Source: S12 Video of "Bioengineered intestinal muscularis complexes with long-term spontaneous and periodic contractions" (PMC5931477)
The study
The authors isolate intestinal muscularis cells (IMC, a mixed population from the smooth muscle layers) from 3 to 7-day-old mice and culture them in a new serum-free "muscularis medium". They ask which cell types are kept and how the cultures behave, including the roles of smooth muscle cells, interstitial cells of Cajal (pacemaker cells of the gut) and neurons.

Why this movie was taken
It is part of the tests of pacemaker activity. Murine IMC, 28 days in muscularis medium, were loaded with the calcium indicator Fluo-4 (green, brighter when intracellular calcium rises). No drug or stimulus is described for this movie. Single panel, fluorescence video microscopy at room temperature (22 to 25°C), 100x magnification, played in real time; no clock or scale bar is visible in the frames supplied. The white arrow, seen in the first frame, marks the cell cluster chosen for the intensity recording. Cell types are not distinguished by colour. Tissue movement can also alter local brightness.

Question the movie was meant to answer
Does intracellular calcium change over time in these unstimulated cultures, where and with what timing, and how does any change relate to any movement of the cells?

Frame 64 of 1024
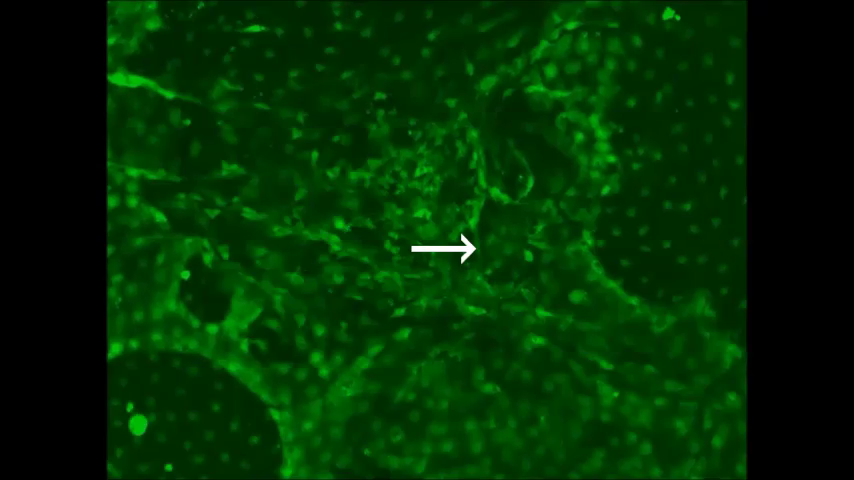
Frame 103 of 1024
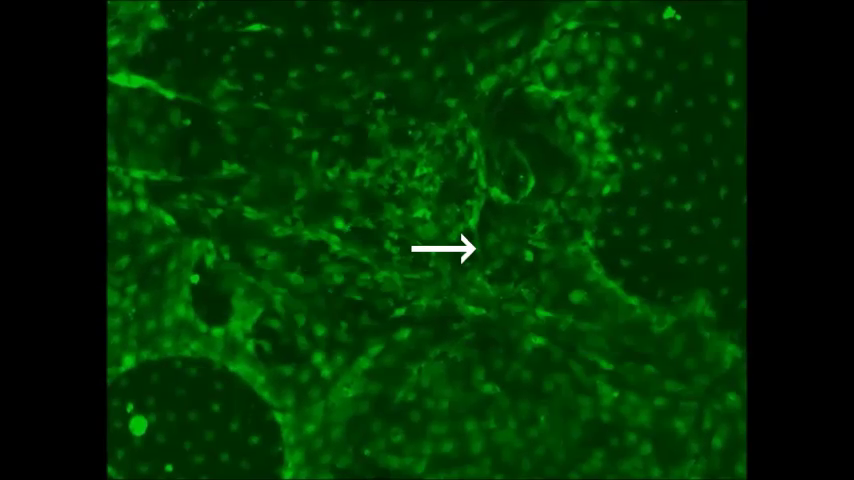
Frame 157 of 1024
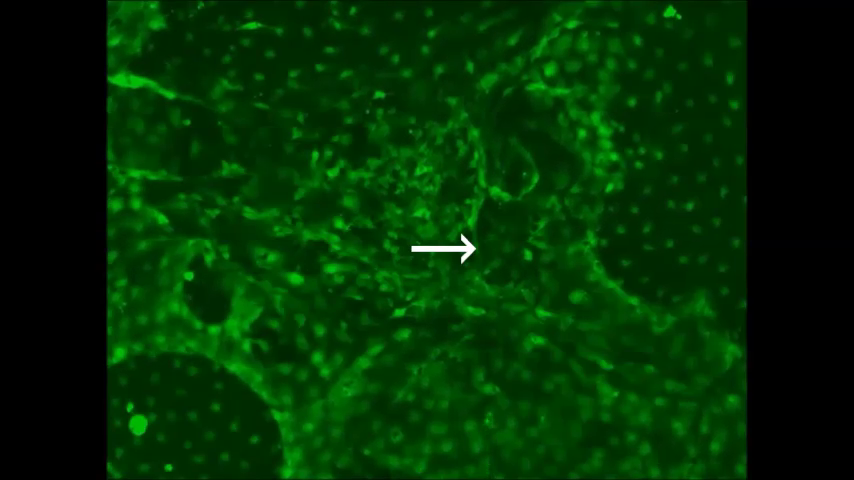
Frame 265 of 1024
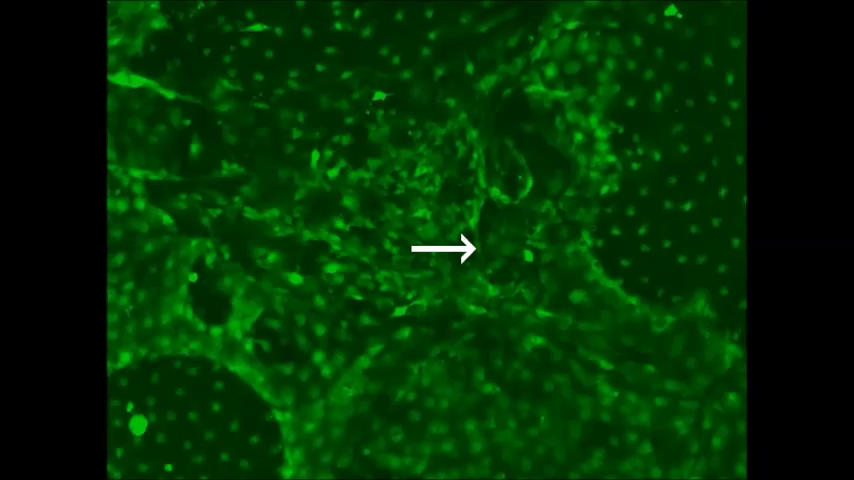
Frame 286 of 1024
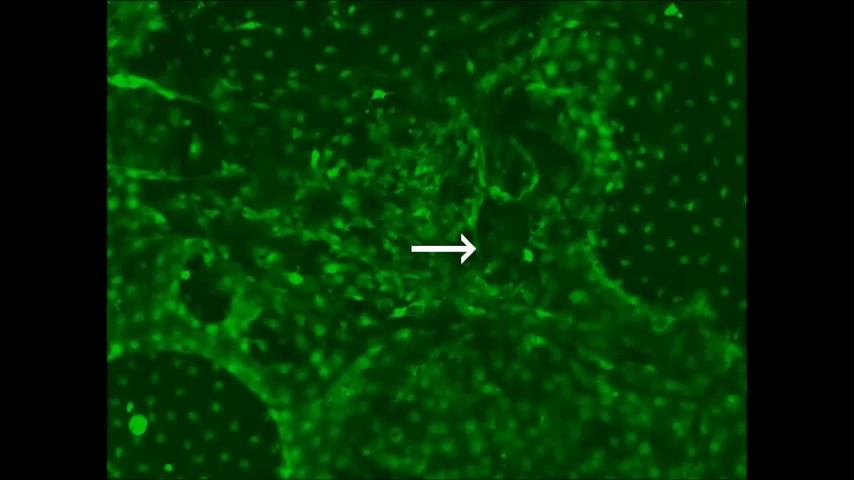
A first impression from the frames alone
One cell shows a slow, very long Fluo-4 rise and fall that spans many contraction cycles. Seen: this cell is hardly distinguishable at frames 1 to 43. It stands out by about 117, is among the brightest bodies nearby at 147, stays bright through about 556 to 585, and has faded back by about 673 to 702. Over the same frames the rounded body on the gap rim stays bright, so a change in lamp or exposure does not explain it. The cell is bright whether the strand is in (147, 322, 497) or out (157, 234, 430, 541), so compaction does not explain it either. Known: enteric glia, fibroblast-like cells and other non-excitable cells can show store-release calcium rises far slower than muscle transients. Inference: the mixed culture may contain a second, slow calcium activity in non-contractile cells, unrelated to the roughly 40-frame and 80-frame rhythms. The notes follow only the marked patch, the strand and the flat sheets. Dye entering a damaged cell, or a cell moving into focus, remains possible.

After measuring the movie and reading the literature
Many gut-culture cells show slow calcium-dye humps
In two movies of cultured gut muscle, many cells, not just one, slowly brightened with a calcium dye over seconds and most faded again in one movie; why they did so was not tested.

What could not be tested comes first: neither the trigger nor the cell type of these signals can be established from the movies. There is no dark control, stain or drug, and the time the lamp came on is not stated.

The reader saw one cell beside the oval gap glow across many contraction cycles. The pixels show it. After motion registration, the best-matching cell rises 1.8-fold, half-way at frame 125, and half-falls at 541. The surrounding ring and an unsaturated neighbour hardly change, and its apparent size does not track brightness, so lamp drift and simple defocus are poor explanations. The reader's lamp control, the rim body, is at the display ceiling and cannot serve. Part of the plateau is clipped, and the decay is stair-stepped by video refresh.

The cell is not alone. Seven of seven individually traced candidates show a hump, and 132 of 277 rising peaks across S12 are slow and non-oscillating, about 86% of them losing over half their rise. Nor is it universal: 16 of 22 steady bright peaks near the gap show no such rise. The one other Fluo-4 movie, S13, also has slow risers, 125 of 280 peaks, with 69% falling by more than half before it ends.

Timing points two ways. In S12, 154 of 184 rise detections fall in the first 300 frames and rises almost stop after 600, as if something near the start of recording set them off. Blue excitation is a candidate, because it slowly raised Fluo-4 signal in a cultured glial line, although more slowly and more lastingly (PMC3209432). S13 weakens this: only 94 of 195 detections are early, and a burst of 39 occurs near frames 700-800. I therefore put a start-linked trigger at about 45%, close to spontaneous slow activity at about 40%.

Network neighbours begin at similar times (48 peaks), but no single origin beats chance and the top sheet shows no such clustering. Patchy onset is seen; a wave is not shown. Long, patchy glial activity is known in mouse colon (PMC4639702), but nothing here identifies glia.

The paper reports only fast, periodic oscillations of contracting clusters. Fig 4D and 4E plot those alone, and its code equalises every frame before seeking a frequency. The slow humps are unreported in what I read, but slow calcium transients are a known kind; only their occurrence in this culture is new. A cheap test: record after several minutes of prior illumination, repeat with dim or intermittent light, then stain for cell type.

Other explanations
1. Spontaneous slow calcium activity in glia, fibroblast-like cells or ICC (about 40%). For: long duration, late starters in S13, long patchy glial transients in mouse colon (PMC4639702). Against: S12 rises nearly cease after frame 600. No marker identifies a cell type.
2. Slow wave through the network (10%, may overlap). For: neighbouring network peaks start at similar times (mean gap 96 against 142 frames permuted, 0 of 3000 as low, n = 48 peaks) and onset drifts left to right (rho 0.39, p 0.005). Against: no vertical trend (p 0.28), no single origin beats chance (rho 0.54, permutation p 0.21), no similarity in the top sheet (p 0.34); duplicate peaks within a cell could inflate neighbour similarity.
3. Lamp, exposure or compression (under 5% for the large humps; contributes steps and perhaps the 6% global trend). Against: flat unsaturated neighbours, up to 2.2-fold change.
4. Focus or movement (under 5% for B; not excluded cell by cell for all 132 peaks). Against: rings and neighbours unchanged.
5. Dye entry into a damaged cell (under 5%). Against: many cells, most returning towards baseline.

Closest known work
Nearest: PMC3209432 (opened). 480-nm light with Fluo-4 gave slow Ca2+ rises in 46 of 47 cultured MIO-M1 Mueller glia. Same: slow dye rise under blue light at room temperature. Differs: peaks at 3-4 min, usually sustained, different cells.
PMC4639702 (opened): enteric glia in intact mouse colon with long, patchy activity and no clear wave front. Same: gut, slow, patchy. Differs: tissue, stretch-evoked, GCaMP, known cell type.
PMC5640625 (opened): mechanically evoked astrocyte waves lasting tens of seconds to over 120 s. Differs: known stimulus, astrocytes.
PMC11914552 (opened): same laboratory's culture system, reports Ca2+ flux frequency; slow transients not found in the passages read.
Left as new: only the occurrence of such slow humps in this beating muscularis culture.

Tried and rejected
Single-cell reading: rejected. Clean radial wave: not supported. Rim body as lamp control: rejected, at display ceiling. S13 late burst as a label artefact: rejected, labels still present at frame 841 and 39 rises remain after masking. GFP movie S2 as negative control: inconclusive; rises per window 11, 1, 1, 0, 0, 59, 0, 0, 0, with a brightness step near frame 560. Sheet-before-network order: medians differ (right sheet 181, network 227 in S12) but I did not test the difference, so it is not claimed.

